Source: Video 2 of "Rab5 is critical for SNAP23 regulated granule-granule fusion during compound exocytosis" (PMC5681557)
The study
The authors use RBL-2H3 cells, a rat mast cell line, to ask how secretory granules fuse with the plasma membrane and with each other when the cells are triggered through their IgE receptor, and test what the small GTPase Rab5 and the SNARE protein SNAP23 do in it.

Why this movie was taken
It is a control for the Rab5 knockdown movies. Cells were transfected with NPY-mRFP (red, secretory granule reporter) and the control vector pSilencer, loaded with FITC-dextran (green) for 48 h and sensitised with IgE. FITC is quenched in acidic granules and brightens when the granule interior becomes less acidic, for example on opening to the outside; overlap of red and green looks yellow. Antigen (DNP-HSA, 50 ng/ml) was added at t=0. Single two-colour overlay, live, Zeiss LSM Pascal confocal, one image every 30 s. No clock or scale bar is visible in the first and last frames; total duration is not stated.

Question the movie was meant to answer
After antigen, how do the red and green signals change over time, and where?

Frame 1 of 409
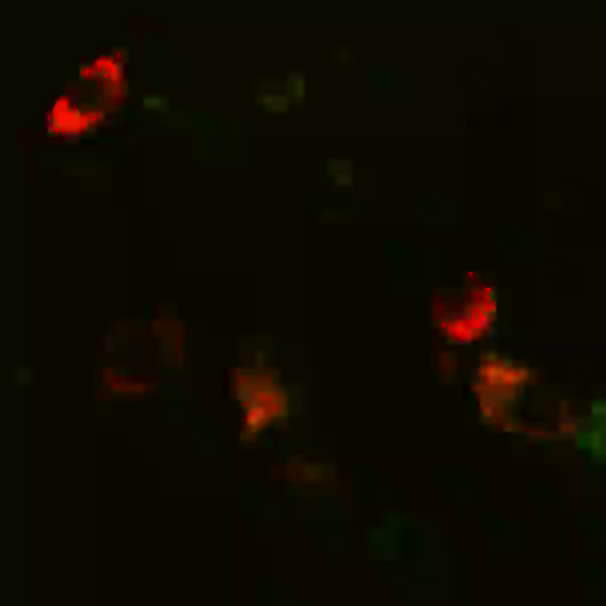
These RBL-2H3 mast cells store their mediators in acidic secretory granules, which are lysosome-related and so collect both cargo made by the cell and fluid taken up from outside. NPY-mRFP marks the granules of transfected cells, while FITC-dextran, endocytosed over 48 h, reports their lumen and is dimmed by its acidity. When antigen crosslinks IgE-bound FcεRI, known signalling through Syk, calcium and PKC drives SNAREs to fuse granules with the plasma membrane, and in compound exocytosis with each other. An opened granule loses its proton gradient, so FITC should brighten, and NPY-mRFP may then escape. The empty pSilencer vector leaves Rab5 in place, so these cells should show the normal response.

At the start, the granules look loaded and mostly closed. NPY-mRFP packs into crescents or partial rings around a dark space, probably the nucleus, and the brightest cells show almost no FITC, as expected for acidic granules, although poor dextran uptake would look the same. Two dimmer cells already show some FITC overlapping NPY-mRFP, perhaps from heavier loading or less acidic compartments. The FITC-rich patch touching one of them, with little NPY-mRFP, is probably an untransfected neighbour. The small dim ovals near the elongated cell give a weak signal in both channels and are much smaller than a cell, so they are probably autofluorescent debris. Single granules are not resolved, so fusion cannot be judged yet.

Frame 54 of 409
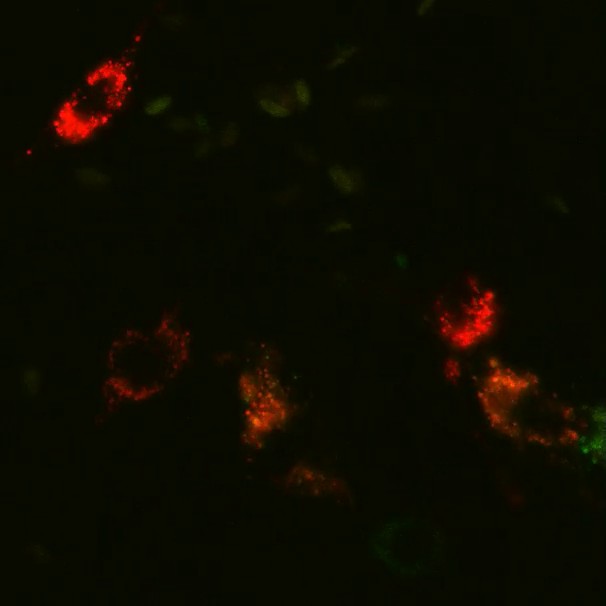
The cells still hold their granules closed, with no clear sign of secretion about 7 min after antigen. NPY-mRFP remains in discrete puncta packed around the dark, probably nuclear region, and a few granules sit far out in the thin processes of the brightest, spindle-shaped cell. That cell and the rounded one still show almost no FITC, so their granules are either still acidic or poorly loaded with dextran. The overlapping cells contain mixed puncta, some richer in NPY-mRFP and some in FITC, as expected if granules take up dextran unevenly or differ in pH. The puncta become sharper mainly because the compressed video recovers detail, so their appearance is not granule formation or fusion.

The faint FITC ring around a dark centre fits an untransfected cell with perinuclear dextran. Antigen signalling may already be under way upstream of fusion, but these reporters cannot show it.

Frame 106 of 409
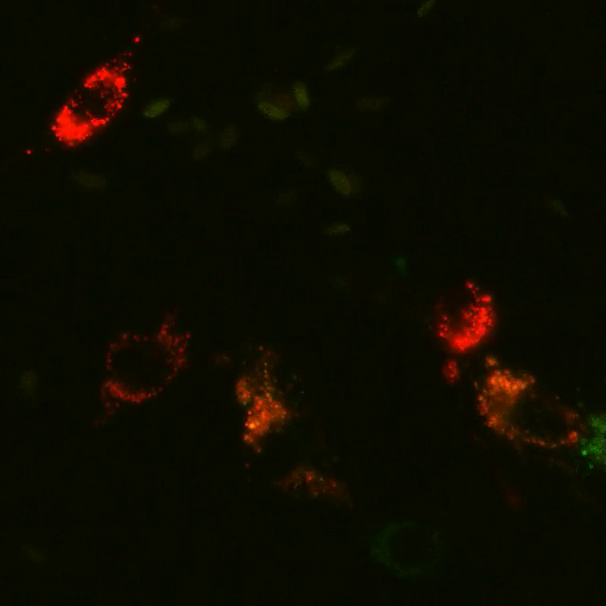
The granules are being rearranged inside the cells, but they do not yet appear to open. In the double-labelled cell beside the FITC-rich neighbour, NPY-mRFP granules settle into a thinner row along one margin. In the central mixed cell, several puncta line up in a single file in its narrow extension. Such rows suggest granules held on cytoskeletal tracks; in other work, antigen promotes microtubule-based granule transport toward the mast cell surface, but slow shape change or a small focus shift could give the same picture. The rounded cell's granules also gather into a more compact crescent.

FITC does not rise steadily in any granule population. Isolated FITC-rich puncta in the central cell shift or fade between views, so they are better explained by granules crossing the focal plane than by fusion. The two brightest NPY-mRFP cells remain almost free of FITC and keep their cargo, so large-scale release is not evident. Antigen may be driving the movement, but ordinary granule motility would look similar.

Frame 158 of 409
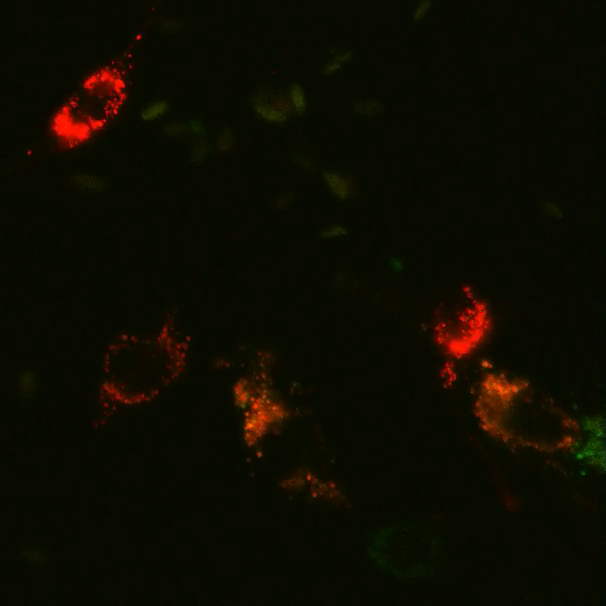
The granules keep moving locally while staying closed, and no cell shows a secretory response yet. In the rounded cell, NPY-mRFP keeps its crescent beside the dark, probably nuclear region. The small outlying granule group below it blurs and resolves again into separate puncta, as expected if granules move through the focal plane rather than fuse or divide. The spindle-shaped cell also keeps its cargo, including granules far out in its processes.

FITC shows no lasting rise in the double-labelled cells, and the two brightest NPY-mRFP cells remain nearly free of it, so there is no sign that granule lumens are losing acidity. The single file I noted in the central cell's extension has become a looser cluster, which weakens the case for sustained transport along a track. Antigen signalling may still be building towards fusion, but brief or small openings between images could be missed.

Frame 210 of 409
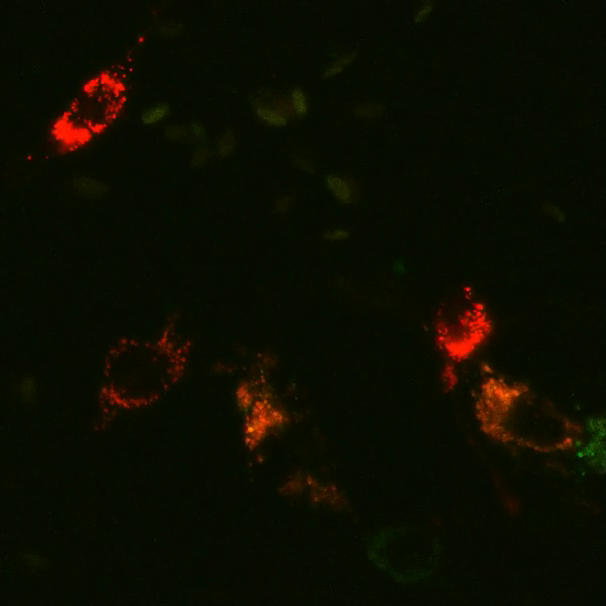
The granules stay closed and loaded, so the cells still show no secretory response halfway through the movie. In the spindle-shaped cell, the dense NPY-mRFP mass at one pole loosens slightly into lobes and separate granules, and a second granule becomes visible in the thin process beyond it. This could be local granule movement or a slight focus change; the cell loses no obvious cargo and gains no FITC, so its granules give no sign of having opened.

The rounded cell's outlying granules blur together again, which supports movement through the focal plane over lasting fusion. In the central mixed cell, a few puncta along the lower edge of the main cluster look brighter in both reporters. Neutralisation should raise FITC while leaving NPY-mRFP unchanged or falling, so granules coming into focus explain this better. Even with Rab5 present, these cells have so far shown no detectable widespread opening, although signalling and small, brief fusions would escape these reporters.

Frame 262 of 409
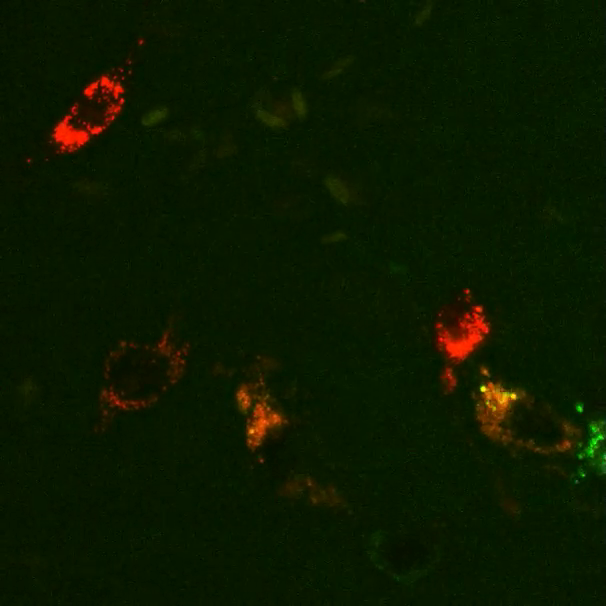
The first granules now appear to lose their acidity, about 32 min after antigen. In the double-labelled cell beside the FITC-rich neighbour, one granule at the outer edge of the packed pole flares in FITC, and about a minute later several more follow, while the neighbour's diffuse patch breaks into intense puncta. Granules in the central mixed cell gain nothing above their surroundings, so a general gain in FITC signal cannot explain this selective rise.

FITC rises where NPY-mRFP is still present, so the lumen has probably neutralised before much cargo has left, as expected for a newly opened or narrow fusion pore. Some puncta lie within the granule mass, which would suit granules fusing through one another, but the membrane above could be close, and neutralisation without fusion is possible.

FITC also rises across the field for several minutes before the first granule flares. Cell interiors gain only part of that rise, so the medium itself is becoming fluorescent. Dextran released by cells outside the view is a plausible source, but the frames do not show one. The two brightest NPY-mRFP cells remain FITC-poor and loaded, so a response there could go unseen.

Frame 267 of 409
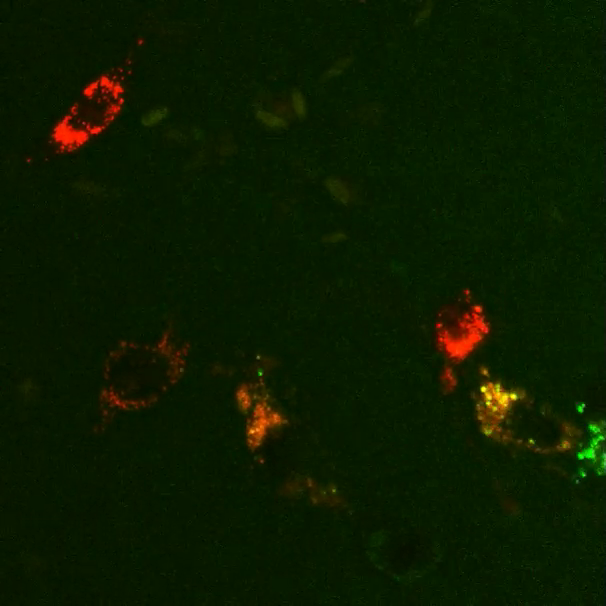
Granule neutralisation is spreading, both through the first responding cell and into other cells, all within one 30 s step. In the double-labelled cell, many more puncta at the granule-packed pole brighten in FITC, and a few light up along the thin granule row on the far side of the nucleus. The puncta that flared earlier stay bright in place, which suits fusion pores that stay open better than drifting focus. NPY-mRFP does not fall as they brighten, so cargo has not yet largely escaped.

The central mixed cell now joins in. FITC puncta appear in its narrow extension, where little NPY-mRFP was visible, and its lower neighbour gains a few too. The FITC-rich cell also brightens further. Cells joining within a minute or two of each other suggest a shared trigger, probably antigen signalling.

New puncta next to earlier ones would fit granule-to-granule fusion, but they remain separate, so independent fusions are equally possible. The two brightest NPY-mRFP cells are unchanged.

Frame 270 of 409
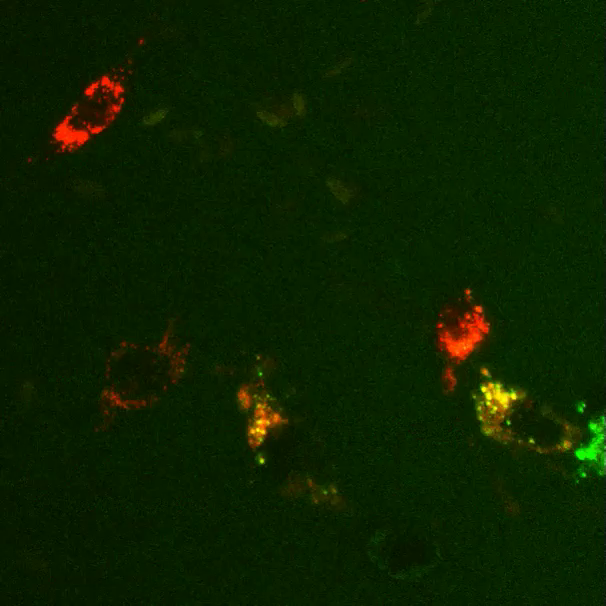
The neutralisation wave has now reached the main granule store of the central mixed cell. Many puncta within its cluster gain FITC while keeping NPY-mRFP. The lone granule beyond its lower tip, previously marked mainly by NPY-mRFP, also becomes FITC-bright in place, which suits a loaded granule losing its acidity better than a new one arriving.

In the first responding cell, FITC spreads further through the packed pole, and a punctum lights up beside the probable nucleus. Neutralisation this deep would fit granules opening through already fused neighbours, but one optical plane cannot exclude plasma membrane just above or below. The puncta stay distinct, so merging is not shown.

The rounded cell's densest granules also brighten, with FITC in their brightest part about doubling above the field. They therefore held quenched dextran and are starting to respond. The spindle-shaped cell does not change. The ring-shaped cell looks softer, but its NPY-mRFP holds steady without a FITC gain, so it shows no release yet.

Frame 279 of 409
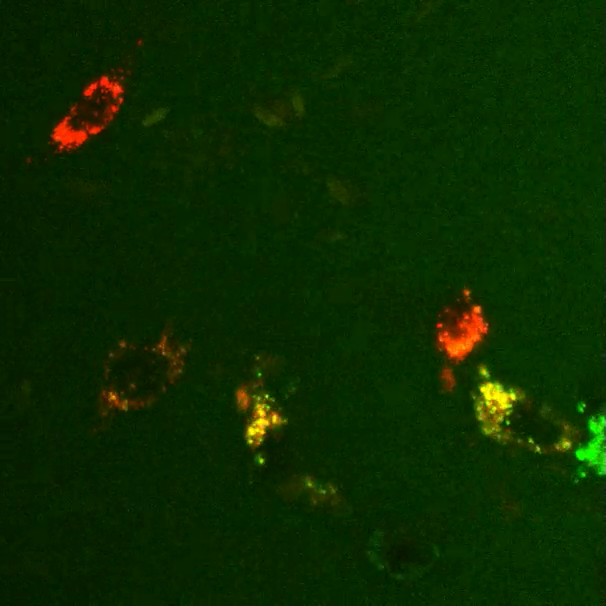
Granule neutralisation now reaches cells that had looked unresponsive. In the ring-shaped cell, FITC rises in puncta scattered around the NPY-mRFP rim while the cell's centre stays darker, so its granules probably held quenched dextran all along. The rounded cell's crescent gains FITC strongly, confirming that it was loaded but acidic. The ring-shaped cell lags about 3 min behind the first responder, as expected if each cell crosses its own threshold for antigen-triggered fusion, or if the trigger reaches it later.

In the central mixed cell, FITC builds through most of the main cluster, and in the first responder the outermost granule at the packed pole also shifts toward FITC. NPY-mRFP rises slightly in both, as well as in the ring-shaped and rounded cells, so neutralisation is not accompanied by net cargo loss. Higher pH, swelling of crowded granules or focus could explain that rise. Puncta remain separate, leaving granule-to-granule fusion unproven.

The medium brightens further, most on the FITC-rich neighbour's side and least on the far side. A change in detector gain would not make such a slope; fluorescent dextran spreading from one side would. The spindle-shaped cell, on the far side, shows no clear FITC gain.

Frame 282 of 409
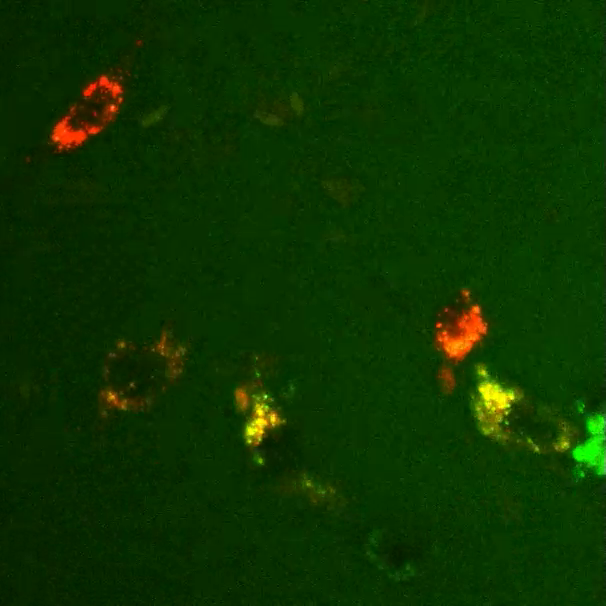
The first responder's granules keep neutralising while holding their cargo. At the lower part of its packed pole, granules that were mixed now carry FITC more evenly with NPY-mRFP, which suits late granules joining those already opened. Boundaries between puncta soften, as granule-to-granule fusion would predict, but the view is slightly blurred elsewhere too, so merging is not shown. The FITC-rich neighbour's puncta also swell into confluent lumps, where near-saturated signal could hide separate granules.

The response is also reaching the spindle-shaped cell, where faint FITC begins to stand out above the surroundings, slightly in its packed pole and near the granules at its opposite end. The ring-shaped cell gains more FITC, and the rounded cell's much larger gain is maintained.

FITC in the surrounding field rises again, still higher on the FITC-rich neighbour's side, while the probable nuclei and the area beside the central cell's cluster stay darker. The medium is therefore fluorescent. Dextran from so few visible cells would be heavily diluted, so cells beyond the view may contribute. No cell loses its NPY-mRFP store.

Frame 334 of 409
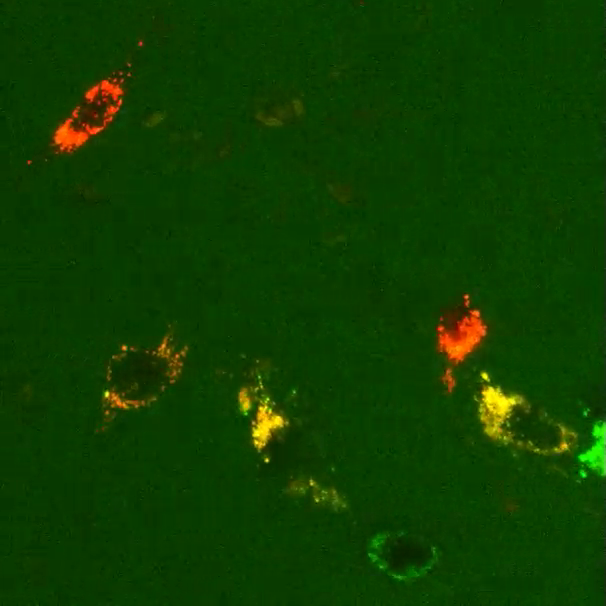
The response reaches the last cells, peaks and then partly recedes. In the spindle-shaped cell, distinct FITC puncta light up at about 36 min in the packed pole and beside the nucleus, and their contrast with the field roughly trebles within about a minute. This cell therefore had loaded granules and does respond, about 4 min after the first one. The ring-like, apparently untransfected cell brightens along its rim at the same time, so the response does not depend on expressing NPY-mRFP.

FITC then falls back in these late cells and in the rounded one, by about a third from their peaks, while NPY-mRFP holds. Dextran escape, reacidification or bleaching could cause this. The first responder and central mixed cell keep nearly all their gain, and their reporters become more evenly matched. The NPY-mRFP-rich group beside the central cluster also gains FITC, suggesting late granules joining. The cluster looks more confluent, as compound fusion would predict, but crowding of separate granules is equally possible.

The medium's FITC evens out across the field, peaks near 39 min and starts to fall. NPY-mRFP in the responding cells ends higher than before the response, so cargo loss is not visible.

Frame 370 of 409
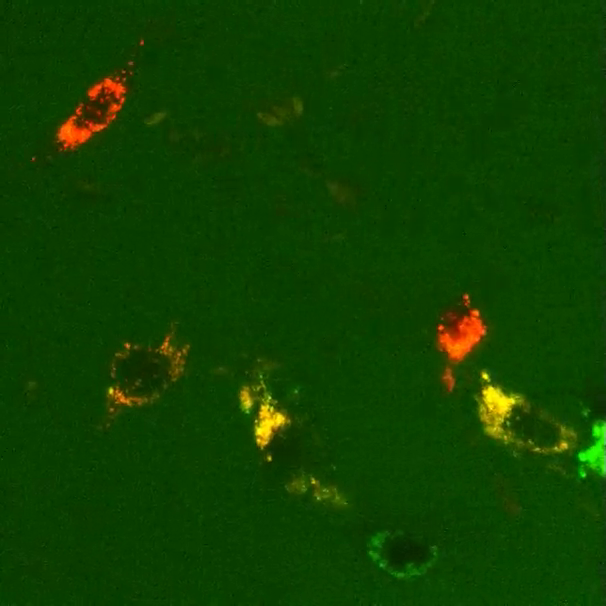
The response has reached a plateau in the strong responders: no new cell neutralises its granules, and those that responded most stay that way. The first responder and the central mixed cell keep FITC and NPY-mRFP closely matched across their granule clusters, so most lumens have neither regained enough acidity to quench FITC nor emptied their cargo. Persistently open, narrow or cargo-restricting pores could explain this, but so could granules that lost acidity without fusing, and the overlay cannot separate these.

The weaker FITC gains continue to shrink slowly in the rounded, ring-shaped and spindle-shaped cells and along the untransfected cell's rim, although all remain above their starting level. Slow dextran loss, local reacidification or bleaching is possible. FITC in the surrounding field no longer climbs, so nothing here suggests a further wave of release. The spindle-shaped cell keeps its NPY-mRFP store with a small remaining FITC gain, mostly in its packed pole, which shows how unevenly these control cells respond.

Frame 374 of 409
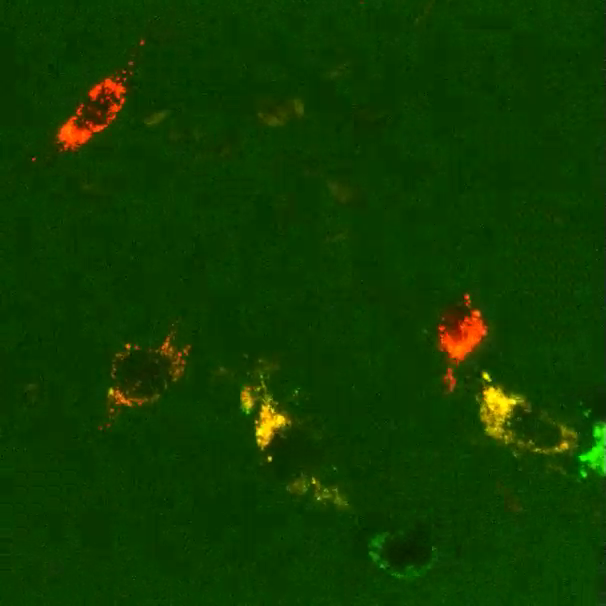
The granules that responded stay neutralised and loaded over this short step. In the first responder and the central mixed cell, FITC still closely matches NPY-mRFP across the packed clusters, so these lumens have not clearly reacidified or emptied. FITC looks lower in the rounded cell's crescent, the ring-shaped cell and the untransfected cell's rim, while NPY-mRFP holds in the first two.

The surrounding medium dims at the same time, by about as much as those cells do. Measured against the medium, the granules of the rounded cell keep their FITC, and those of the ring-shaped cell and the untransfected rim lose very little. The drop therefore belongs mainly to the medium, perhaps as released dextran disperses, and is not a sign that these granules have closed or reacidified. The spindle-shaped cell remains loaded with its small FITC gain, and no new cell responds.

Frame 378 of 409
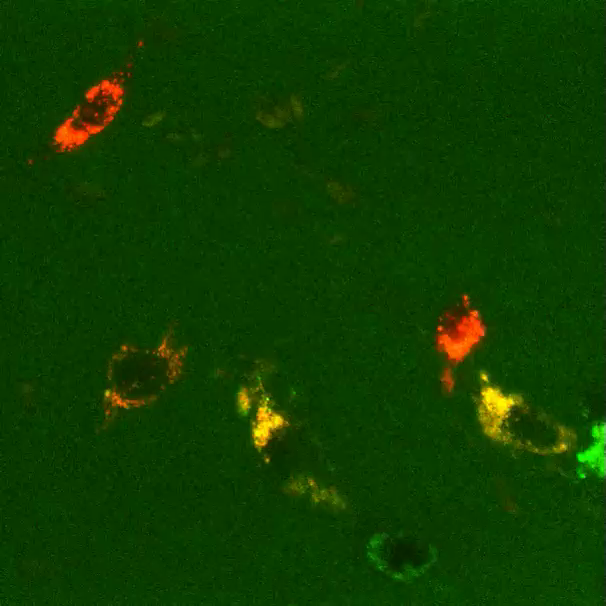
The responding granules stay neutralised and loaded, with no new opening or clear cargo loss over this short interval. In the first responder and the central mixed cell, FITC still overlaps NPY-mRFP throughout the packed clusters, so most lumens have neither reacidified nor emptied. The lone granule beyond the central cluster looks slightly richer in NPY-mRFP than before. Reacidification or dextran loss could do that to a single granule, but it changes along with a slight softening of detail and a small common displacement of all the cells, so a shift in stage or focus is more likely. The same shift explains why granules in the rounded cell's outlying group and along the ring-shaped cell's rim look less distinct, which is not evidence of granules merging.

The rounded and spindle-shaped cells show no new FITC gain once the medium is taken into account. They keep most of the modest FITC they already had, together with their NPY-mRFP.

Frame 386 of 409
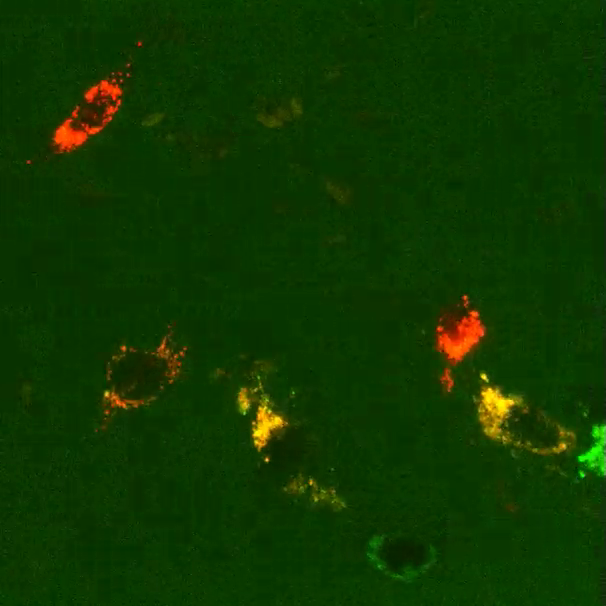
The responding granules remain largely neutralised and loaded, and no cell starts a new response. In the first responder and the central mixed cell, NPY-mRFP holds across the packed clusters. FITC still overlaps it but weakens slightly, by a few per cent above the field, so the balance tips toward NPY-mRFP. Slow dextran loss or partial reacidification of the lumens could do this, as could bleaching. The surrounding medium dims much more over the same time, and that accounts for most of the apparent FITC drop in the ring-shaped cell; the untransfected cell's rim loses a little beyond it.

The ring-shaped cell's rim and the rounded cell's outlying group resolve again into separate granules, supporting the view that their earlier blurring was not merging. The spindle-shaped cell keeps its dense store and the single granules far out in its processes, and both it and the rounded cell hold the small remainder of their FITC gains.

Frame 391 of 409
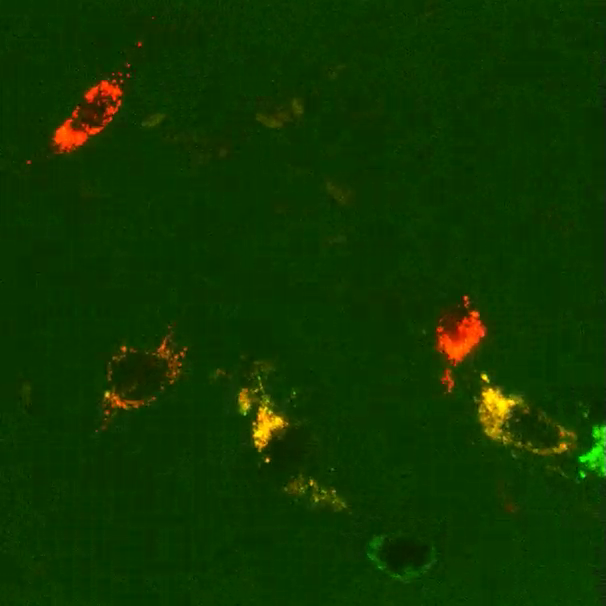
The responding granules remain on their plateau, neutralised and still loaded. FITC and NPY-mRFP overlap throughout the first responder's packed pole and the central mixed cell's cluster, so there is no sign of a new round of opening, abrupt reacidification or cargo loss. A stable balance between the reporters suits pores that stay open but hold cargo back, although granules that lost acidity without fusing would look the same.

The only local change is in the spindle-shaped cell, where a faint NPY-mRFP granule becomes visible farther out along the thin process, beyond the previous outermost one. It may have travelled outward or come into the focal plane as detail sharpens; only one new image is available here, and no movement from the neighbouring granules is seen. It shows no detectable FITC, so its appearance does not indicate secretion. The rounded cell's outlying granules also separate slightly better, again favouring focus over fusion.

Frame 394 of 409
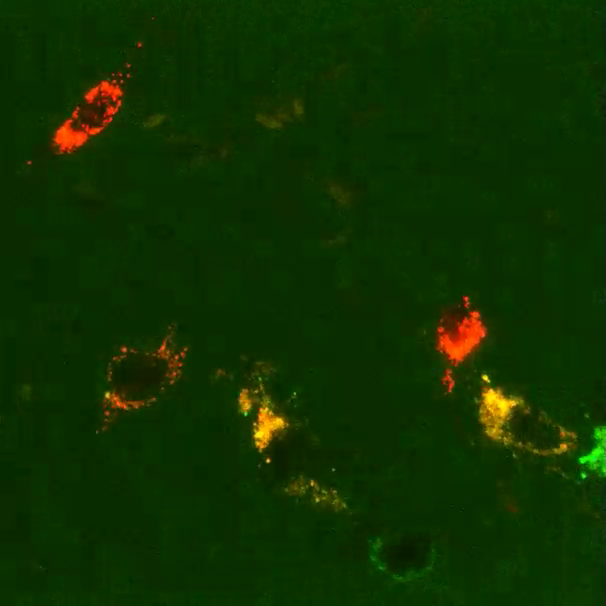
The responding granules stay neutralised and loaded, and no cell opens new granules or loses visible cargo over this short interval. In the first responder and the central mixed cell, FITC and NPY-mRFP remain matched through the packed clusters. Their lumens therefore stay much less acidic than before the response, whether because pores remain open or because the granules have not reacidified after losing acidity some other way.

The surrounding medium dims again, and the untransfected cell's rim looks weaker and more broken up with it. Measured against the medium, however, the rim keeps almost all its FITC, as do the other cells, so the granules themselves show no fresh loss. That the granules hold while the medium falls argues against a detector change and fits dextran clearing from the medium.

The faint outermost granule in the spindle-shaped cell's process stays where it was, giving no support for continuing outward transport. That cell and the rounded cell keep their NPY-mRFP stores and the remainder of their FITC gains.

